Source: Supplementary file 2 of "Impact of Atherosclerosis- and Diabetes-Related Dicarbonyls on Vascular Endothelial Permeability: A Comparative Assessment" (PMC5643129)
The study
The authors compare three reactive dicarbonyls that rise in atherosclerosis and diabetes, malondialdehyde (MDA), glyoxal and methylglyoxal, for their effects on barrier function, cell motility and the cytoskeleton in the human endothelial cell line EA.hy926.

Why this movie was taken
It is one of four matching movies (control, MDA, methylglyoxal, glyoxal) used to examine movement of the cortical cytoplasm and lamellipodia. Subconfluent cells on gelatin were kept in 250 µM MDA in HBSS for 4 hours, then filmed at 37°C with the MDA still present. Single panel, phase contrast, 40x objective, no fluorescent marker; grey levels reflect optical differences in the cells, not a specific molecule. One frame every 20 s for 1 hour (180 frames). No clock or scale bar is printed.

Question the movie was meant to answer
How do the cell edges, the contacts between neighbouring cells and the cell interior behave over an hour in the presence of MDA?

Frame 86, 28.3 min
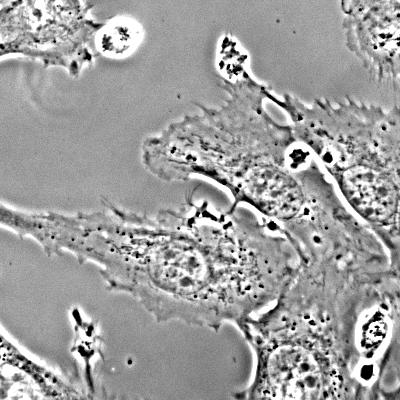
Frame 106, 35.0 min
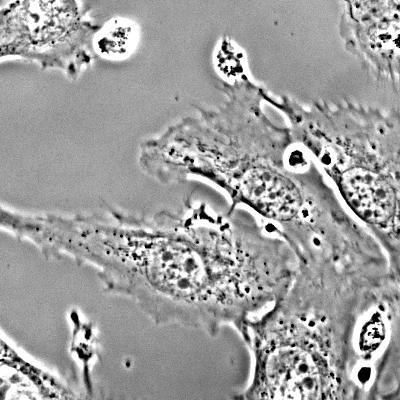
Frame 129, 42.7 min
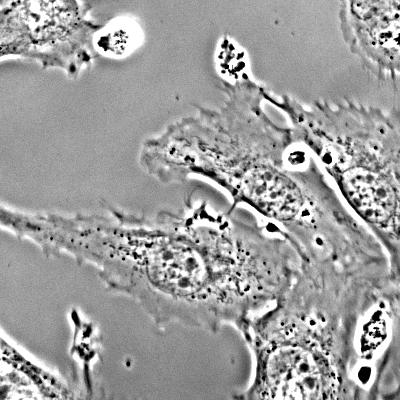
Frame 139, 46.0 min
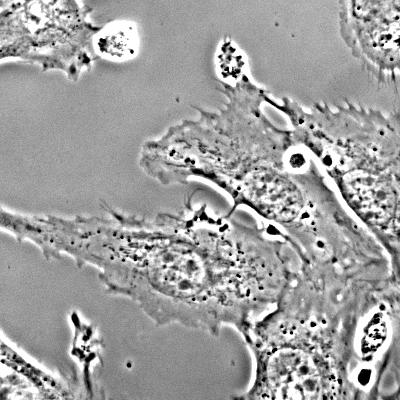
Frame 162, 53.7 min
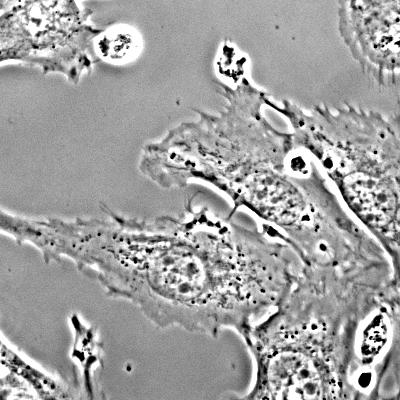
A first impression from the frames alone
Jagged dark margin strand resolves into a row of rounded beads. Seen: early on, a continuous, branched dark structure lines this border. From about 25 min it breaks into lobes, and by about 47-56 min it is a row of separate, rounded dark beads that holds to the end. The notes treat this place only as bridges that persist. Known: membrane tubes and thin cell processes can pearl when tension rises or cortical actin support is lost. Inference: a tether or margin fold may be pearling under tension or after cytoskeletal weakening, which would be slow contact remodelling hidden behind an apparently static edge. Granules gathering at the margin, or focus, could look similar.

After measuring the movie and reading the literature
Dark strand at cell edge becomes lumpy
In one blood-vessel cell kept in malondialdehyde, one branched dark strand on the cell's edge that was already lumpy breaks into more compact pieces over about half an hour and later its pieces partly rejoin; why is not known, and nothing ties it to the malondialdehyde.

The claim kept is narrow: one strand, in one cell, in the one malondialdehyde movie. Decisive tests of its cause (membrane dye, actin marker, tension or drug, focus series) cannot be run on these files, so the cause is untested.

What is seen: the lower central cell carries a thick, branched, phase-dark strand along its margin. With drift removed, it is already lumpy and in four to five dark pieces at the first frame. End lobes detach by about 8-21 minutes, and gaps are widest at about 28-43 minutes, covering about a quarter of the path against 3% at the start. Pieces become more compact (solidity 0.52 to 0.79). Focus is not enough to explain this: frames above the same sharpness cut-off give gap fractions of 0.034, 0.242 and 0.068 early, mid and late. That last figure also contradicts beads that stay separate to the end; neighbours touch or rejoin after about 45 minutes.

Evidence against a special event is considerable. Two of four other dark objects measured in this movie also gain pieces, though without gaining compactness. The whole field shows no trend. At a stricter threshold the strand's piece count barely moves. By eye, dark strands or bodies become separate lumps in untreated control and methylglyoxal cells, though not clearly in glyoxal. I could not put numbers on the control because its structure drifts out of view.

Inferred: slow retraction and compaction of an old process or contact strand. Lobes partly follow earlier thick points (r = 0.53, chance level 0.21), but early and late profiles agree only weakly (rho = 0.33). Gathered granules or debris remain possible. Tension-driven pearling is not excluded but is weakly supported, as lobes are unequal and pre-marked.

The source paper reports ruffling, blebbing and actin dots in MDA cells. Figure 3 prints the strand without comment; Figure 4 plots only lamellipodial speed; Figure 5 is fixed cells. The nearest paper opened shows swellings along retraction fibres and tension-induced pearling of membrane tubes. What is left as new is one unmarked instance with partial rejoining: real, but ordinary and of low interest.

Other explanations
(a) Tension- or cortex-driven pearling of a membrane tube, about 12%. For: lobes with necks; fewer actin bundles in fixed MDA cells. Against: lobes unequal (14-98 px at frame 106), object branched and lumpy from frame 1, gaps later narrow, similar lumps without MDA.
(b) Granules, vesicles or debris rearranging on the margin, about 23%. For: rounded lumps; two other dark objects in the field also gain pieces. Against: early pieces elongated and branched; profile partly kept. Not excluded.
(c) Focus or display alone, about 4%. Against: focus-matched result. Focus does blur the onset, and saturated blacks with halo affect where gaps appear.
(d) Ordinary ruffling or blebbing, about 6%. For: the paper names these in MDA cells. Against: blebs turn over within minutes (established knowledge); these lobes last over 30 min.

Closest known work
Nearest opened: PMC9950420 (passages): swellings form along retraction fibres and mature into migrasomes up to several microns; an abrupt tension rise pearls pulled membrane tubes. Same: strand to lumps. Differs: thin fibres or tubes with markers, not a thick branched strand on a margin.
PMC5643129 (source, passages): same movie; ruffling, blebbing, F-actin dots.
PMC5562711 (passages): ROCK-1 blebbing of diabetic endothelium; blebs, not strands.
Abstract only, not opened: PMC7018976 (beaded nanotube model), PMC11706780 (axon pearls-on-a-string), both a check.
Bar-Ziv and Moses seen only as reference 25 of PMC9950420; a title search did not find the cell-pearling paper.
Left as new: only one unmarked instance on one cell margin, with later partial rejoining; no mechanism.

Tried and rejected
Piece count alone: weak (4-7 at threshold 60), so gaps along a path were measured. Drift and focus as sole cause: rejected. Control counts by tracked or padded window: abandoned, structure leaves the field. Whole-field trend towards compact objects under MDA: none; the control field's mean solidity rose 0.73 -> 0.82, so compaction is not shown to be an MDA effect. My earlier statements that the control changes are more vigorous and that methylglyoxal has no comparable case are withdrawn.

